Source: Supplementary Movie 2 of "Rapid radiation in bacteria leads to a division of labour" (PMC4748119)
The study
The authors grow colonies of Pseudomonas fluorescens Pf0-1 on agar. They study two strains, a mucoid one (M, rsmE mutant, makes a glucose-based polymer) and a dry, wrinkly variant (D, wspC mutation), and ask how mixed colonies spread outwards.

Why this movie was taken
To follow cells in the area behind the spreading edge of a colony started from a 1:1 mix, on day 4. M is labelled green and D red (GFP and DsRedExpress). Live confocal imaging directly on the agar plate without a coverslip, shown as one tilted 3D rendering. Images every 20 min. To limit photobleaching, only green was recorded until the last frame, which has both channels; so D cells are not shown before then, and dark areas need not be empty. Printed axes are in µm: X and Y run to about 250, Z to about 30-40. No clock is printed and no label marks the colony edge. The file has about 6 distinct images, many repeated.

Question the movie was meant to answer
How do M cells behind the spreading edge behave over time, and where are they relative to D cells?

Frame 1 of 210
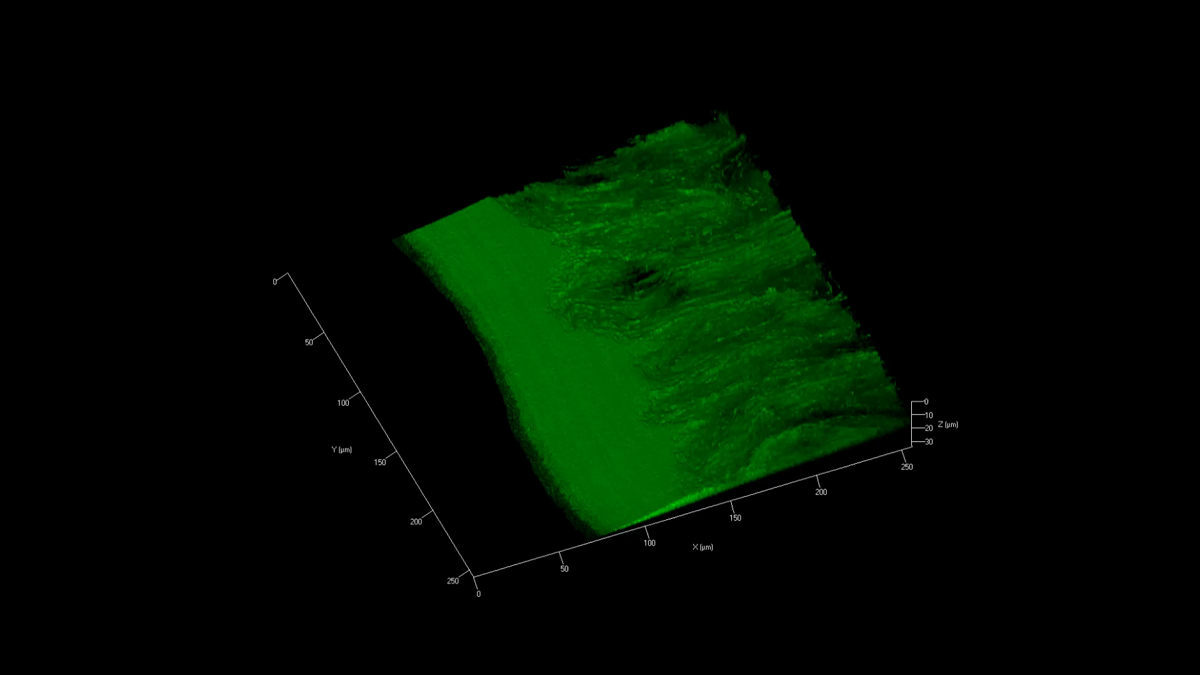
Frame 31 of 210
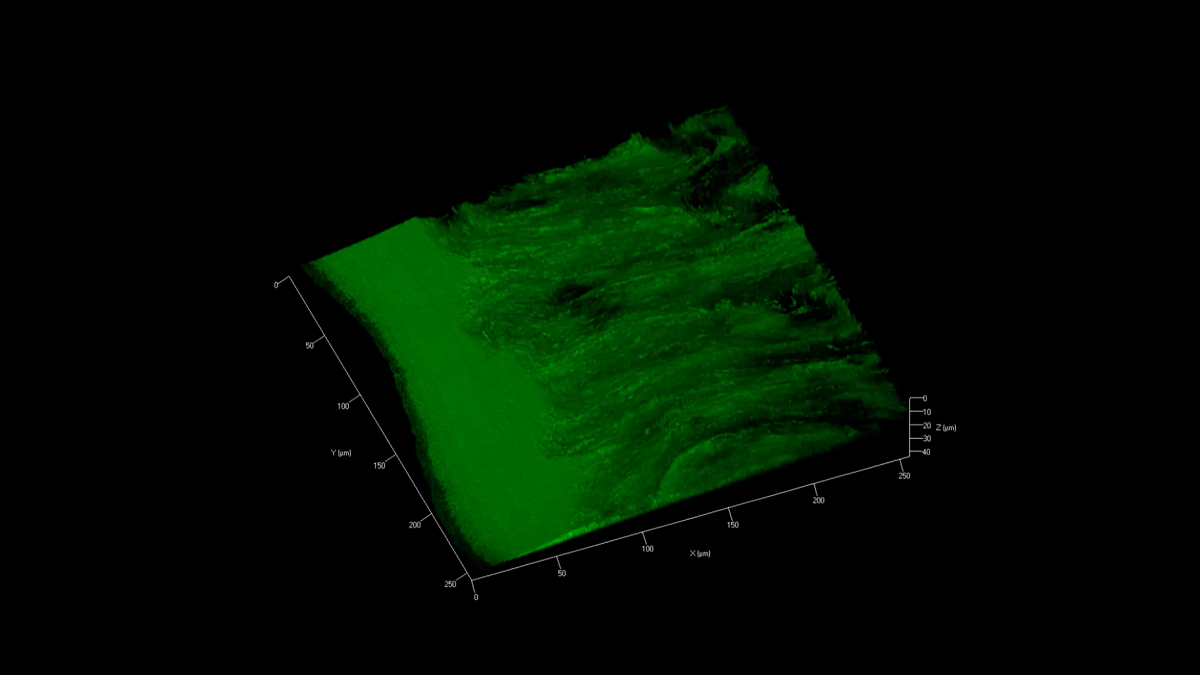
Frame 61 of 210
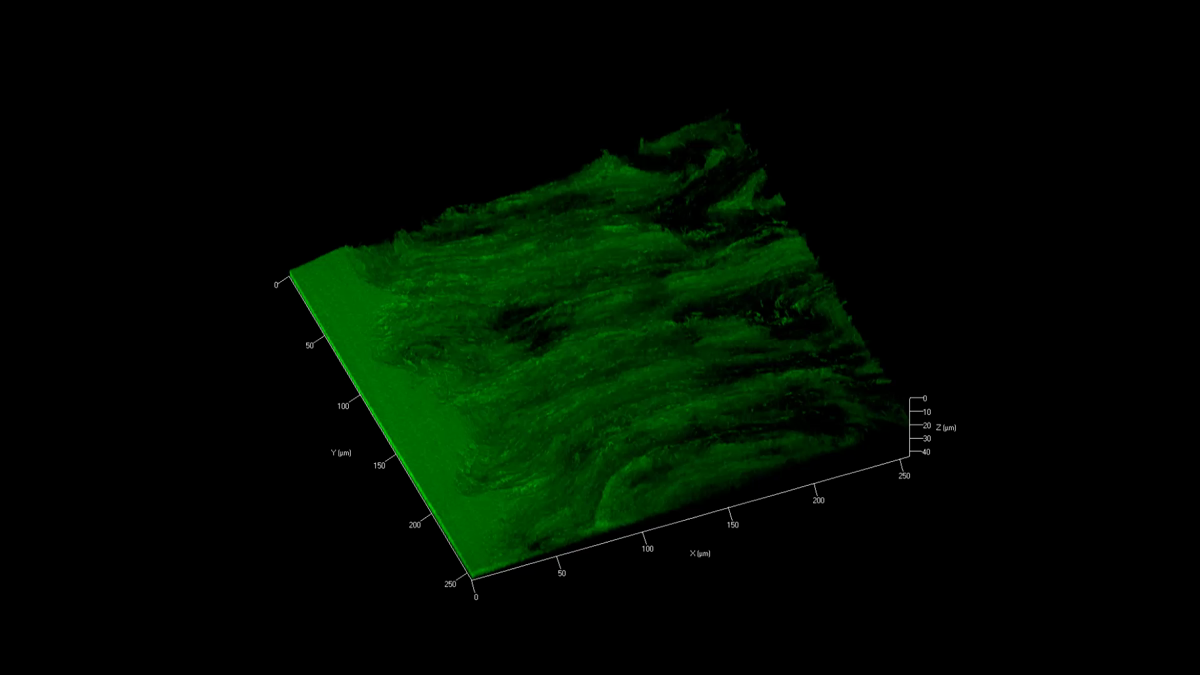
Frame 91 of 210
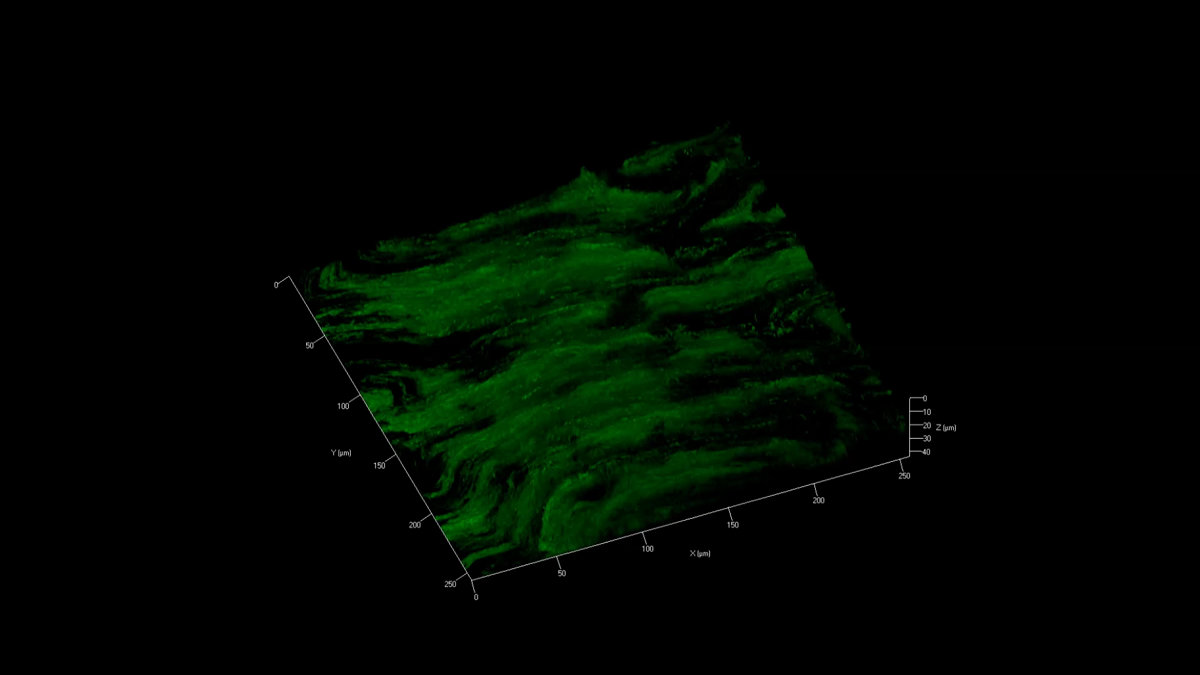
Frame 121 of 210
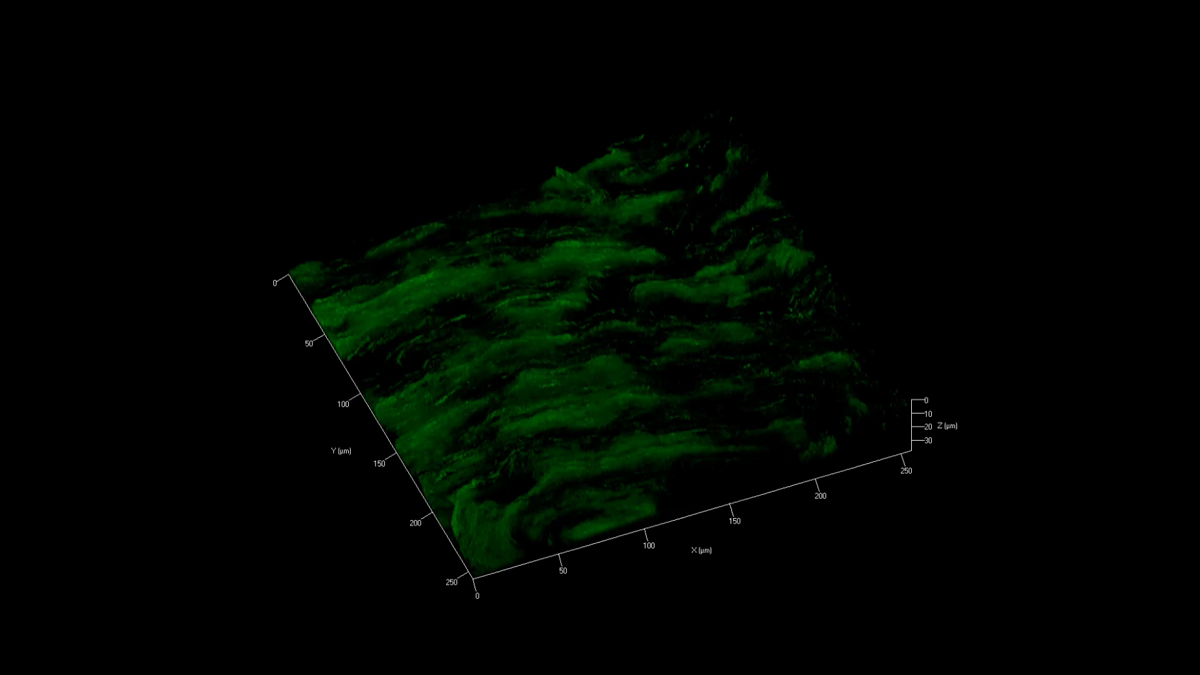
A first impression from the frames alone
Rounded noses at the back of the M rim look like a second strain fingering into M. Seen: the rim's back margin is lobed in three successive images; by frame 61 M files wrap round at least two noses some tens of µm apart, one of them a small curl, while the margin advances with the rim. The rim itself shows no streaks, so the texture begins at this margin. Inference: the margin is probably the advancing front of unrecorded D, and the noses may be fingers formed where one material pushes another of different viscosity or growth pressure, with M files bent round them. This would be a mechanical instability at a boundary between strains inside the colony, not at the outer edge.

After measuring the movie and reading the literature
Rounded bulges of one strain indent the other
In both of two movies, the hidden boundary between the slimy front strain and the region behind it is a row of rounded bulges that ride outward with the colony edge, and in the one movie where the second strain was imaged at this boundary it fills them; whether they are growing fingers is not shown.

What is not tested comes first. In Movie 2, red was recorded only after the margin had left the field, so D in those noses is inferred. No M-only control, mobility measurement or boundary followed from a straight start exists, so a fingering instability is untested; the one growth measurement possible gave conflicting answers.

What is seen is solid. A lobed back margin of the M rim occurs in 2 of 2 movies. In Movie 2, two main noses, 88-110 µm apart, persist in 3 of 3 images showing the margin. The margin keeps its shape (r = 0.80 and 0.75; Y-flipped controls 0.56 and 0.48). It advances 56 and then 49 µm per 20 min, keeping pace with the outer edge in the one interval where both are visible. Material further back moves progressively less, so stage drift does not explain it. The rim's lack of streaks is partly a display plateau; close-ups resolve its cells.

Movie 1 shows who fills such lobes. Two noses persist in 8 of 8 images, and the last, two-colour image has D inside the lobes and M in the clefts. The preceding green margin matches the red boundary at r = 0.77; the highest of 14 non-matching or flipped controls reaches 0.51. A 22 µm offset is probably parallax, though two early frames gave different offsets. Fig. 3b-d and Fig. 4f show lobed D fronts, and Fig. 3c,d shows M files bent round D noses.

Growth is unresolved. In Movie 1, depth is flat (0.08 +- 0.35 µm per 10 min), RMS rises slightly at two of three thresholds, one nose deepens and the other shrinks. In Movie 2, RMS rises or falls with threshold and window. Thus carried-forward folds of an early D/M pattern, visible by 24 h, fit at least as well as fingering. In Movie 1 the margin gains 0.144 +- 0.020 µm/min on the edge, consistent with pushing or overrunning.

The source paper pictures the lobed boundary and reports D pushing and streaming into mucoid M, with Supplementary Fig. 1 supporting pushing. Keyword searches found no discussion of lobes. The nearest theory I opened predicts inner fingering when a less mobile growing population pushes a more mobile one, plausibly D behind M. What remains new is modest: persistence, spacing and depth of the lobes. Two-colour imaging from a straight boundary, varying polymer, would decide.

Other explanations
1. Inherited pattern: early D patches folded by growth and carried forward. For: lobes exist at first sight; no consistent growth; folded red and green bands at 24 h; D patches in M at the centre at 48 h. Against: lobes on both day 2 and day 22 suggest renewal. About 0.45 as main origin; compatible with pushing.

2. Mobility-contrast fingering, growing or saturated. For: adhesive D behind lubricated M resembles the ordering predicted unstable; outer edge smoother than inner margin (RMS 2-4 against about 11 µm); nose A deepened and RMS rose slightly in Movie 1. Against: nose B shrank, depth flat; no mobility measured; two or three noses per field give no wavelength. About 0.25. Classical Saffman-Taylor needs the opposite ordering.

3. Folds of M alone, without D. Against: two-colour images. Untested in Movie 2 and in M-only colonies. About 0.05.

4. Drift or rendering artefact. Against: graded shifts, recurring shapes. About 0.01. The smooth rim is a display plateau.

5. Geometry: the margin is where D overlies M, a wedge rather than a vertical wall. For: D sits atop M; dim M is visible inside lobes. About 0.6; not exclusive of the others.

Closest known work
PMC4748119 (source, opened): nearest. Same strains and structures, lobed boundary pictured, D pushing and streaming reported. Left as new: that named lobes persist and ride with the rim, their spacing and depth, and the inconsistent growth.

PMC13687236 (passages opened; theory, 2026): a less mobile proliferating population pushing a more mobile one gives inner-boundary fingering with an attenuated free edge. Differs: tumour-motivated, no bacteria, predicts amplification not established here.

PMC6959979 (passages opened; eLife 2020): one species' ring pushed by another, front instability, flower patterns. Differs: outer front, motility-driven, two species.

PMC9578434 (passages opened; 2022): mucoid rsmE patches push wild-type neighbours. Differs: no D strain, no spreading edge.

PMC6304124 (search abstract only): tissue fingering model.

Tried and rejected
Stage drift: rejected by graded shifts. Consistent lobe growth: tested by RMS, percentile depth at three thresholds and per-nose prominence; results conflict, so my earlier 'does not grow' was too strong. Frame 61 tip-to-edge gap discarded (edge out of field). Block matches for frames 91-121 scattered, unused. Red-boundary comparison in Movie 2 impossible. Nose spacing as a selected wavelength rejected: two or three noses per field. Onset in Movie 1 untestable: the margin enters through the field's edge.

